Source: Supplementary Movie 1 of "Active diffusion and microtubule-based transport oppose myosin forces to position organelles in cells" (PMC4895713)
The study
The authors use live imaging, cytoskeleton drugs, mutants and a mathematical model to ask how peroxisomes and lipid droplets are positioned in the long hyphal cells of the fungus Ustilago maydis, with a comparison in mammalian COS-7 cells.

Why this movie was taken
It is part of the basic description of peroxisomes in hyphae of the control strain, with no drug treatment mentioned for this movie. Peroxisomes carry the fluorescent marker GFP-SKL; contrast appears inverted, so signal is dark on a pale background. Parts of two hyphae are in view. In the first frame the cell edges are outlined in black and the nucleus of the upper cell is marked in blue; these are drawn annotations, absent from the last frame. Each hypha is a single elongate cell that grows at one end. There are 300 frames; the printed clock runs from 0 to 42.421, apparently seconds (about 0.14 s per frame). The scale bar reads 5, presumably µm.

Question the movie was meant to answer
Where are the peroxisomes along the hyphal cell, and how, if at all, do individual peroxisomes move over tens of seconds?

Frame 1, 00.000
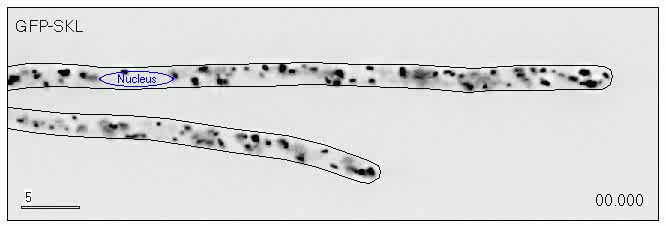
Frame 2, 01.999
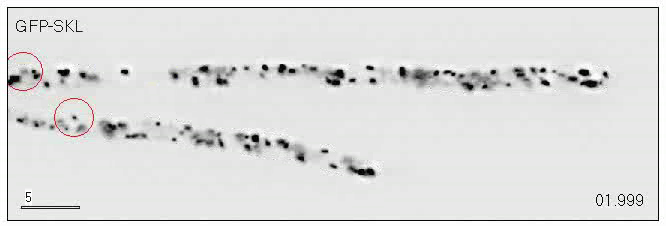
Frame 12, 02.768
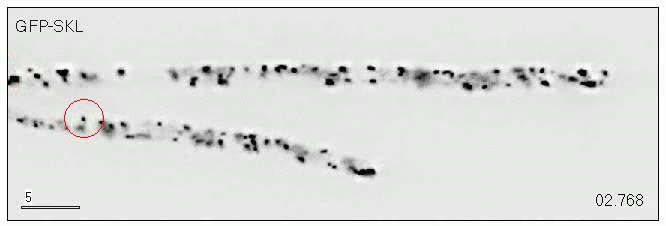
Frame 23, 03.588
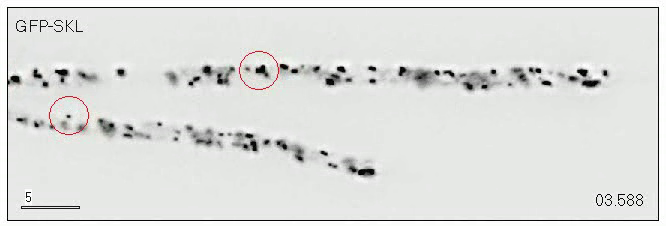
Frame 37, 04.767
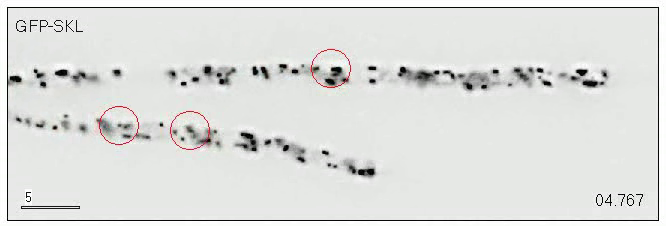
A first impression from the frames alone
One peroxisome spot lengthens, becomes two-lobed and separates: a fission-like event the notes missed. Seen: a single compact dark spot (frames 2-9) lengthens obliquely (frames 12-18), resolves into two lobes (frames 23-26) and gives two smaller spots about 1 µm apart by frame 35. One then parks at the edge and the other joins the group ahead by frame 49. Established: peroxisomes multiply by elongation, constriction and division. Inference: this could be the end of a division, possibly with one daughter pulled away. Two overlapping peroxisomes parting is the simpler rival, and the short duration slightly favours it.

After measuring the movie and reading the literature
Two touching peroxisomes drift apart, probably not dividing
A dark spot in a fungal cell that seems to split in two already has the size and shape of two neighbouring peroxisomes before it splits, and spots in this movie join about as often as they part, so this looks like two organelles separating rather than one dividing.

In hyphae of Ustilago maydis, peroxisomes are crowded and constantly jostled. The first reader saw one spot near the nucleus lengthen, become two-lobed and separate, and wondered about fission. The decisive test, a membrane marker in unsaturated data, cannot be run here, so what follows concerns likelihood for this one event.

The separation is real. Two lobes appear by frames 19-20, the spot breaks at frame 27, and the parts lie 1.1 um apart at frame 35, after about 2.6 s. The lower part stays at the edge to frame 160; the upper meets the group ahead at frames 47-49.

The starting description does not hold. In frames 2-9 the spot is not one compact peroxisome: it covers 54-67 pixels, the later parts about 34 and 21. A fit allowing for saturation prefers two sources 0.34-0.43 um apart from frame 2 onward. Only 10 of 137 small isolated spots pass a looser version of this test, and 17 known just-merged pairs have a similar area (median 54.5 pixels, against 60 here). Against my reading, this spot is tighter than most of those pairs, 4.5 versus 5.9 pixels, and the fit cannot tell two organelles from one elongated organelle. Two organelles are therefore inferred, not seen.

If partings were mostly divisions, splits should outnumber joins. They do not: 467 splits and 454 joins between consecutive frames, 24 and 27 under a strict persistence filter that includes this event. Gap signal at parting (18 splits) is no greater than at joining (21 merges). Supplementary Movie 7, from the same strain, supplies two checked cases where peroxisomes annotated as separate by the authors share one blob and then part. This does not exclude a rare division.

The lower organelle's 1 um shift exceeds what the published diffusion coefficient predicts (about 0.28 um, my calculation). A brief directed push is inferred; the paper reports such displacements, but the cause here is untested.

The passages of the paper searched do not mention division or this event, but report transient connections between peroxisomes; Figs 1, 2, 4 and 5 and supplement pages 1-3 and 6 do not show it. Peroxisome fission is known in fungi, so even that reading would be a further example.

My reading: two neighbouring peroxisomes parted, about 85% likely; scission about 9%. The finding is ordinary.

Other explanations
1) End of true division of one elongated, constricted peroxisome, a daughter pulled away (about 9%). For: one elongated object gives two parts that stay apart to at least frame 160; starting separation is smaller than in most just-merged pairs (4.5 vs 5.9 px); at frame 20 the valley is a little darker than two sources predict (152 vs 128; 119 vs 112 at frame 22). Against: the valley excess is inside the range for merging pairs; splits and merges balance. A matrix marker cannot show scission.
2) Two peroxisomes with a real transient contact, as the authors propose for Supplementary Movie 7: a subtype of the best explanation, not separable here from plain overlap.
3) Artefact of drift, focus, compression or splicing (<5%). Against: neighbours in the same crop do not split, positions change smoothly, no duplicate frames among frames 2-60. Display saturation does create the impression of one compact spot.

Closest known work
Nearest: PMC4895713 (source, opened): same strain and marker, peroxisomes touching and parting in Supplementary Movie 7. Left as new: only that this particular event occurs in Supplementary Movie 1.
PMC5176036 (opened, passages): U. maydis review; endosome movement drives active diffusion and organelle-organelle interaction.
PMC6719073 (opened, passages): Hansenula polymorpha, live imaging of peroxisome fission and inheritance with Pex14-GFP and DsRed-SKL at 5-min intervals; a membrane marker of the kind missing here.
PMC7232558 (opened, passages): DnmA and FisA take part in peroxisome division in Aspergillus nidulans; genetics, not a seconds-scale event.
PMC3334907, PMC4517885, PMC7175800 (search summaries only): Pex11- or Dnm1-dependent peroxisome proliferation or fission in filamentous fungi.

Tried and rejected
Integrated-intensity conservation: not usable, display saturated. Neck test: small excess at frame 20, but splits and merges overlap. One broader source for frames 2-9: much worse than two. Two-source test: supportive only; 10 of 137 small isolated spots also pass, and the spot behind the nucleus gains. Split/merge counter: crude (threshold, label overlap, includes focus changes), so only its symmetry is used. Not done: counts in Supplementary Movies 2 and 4.

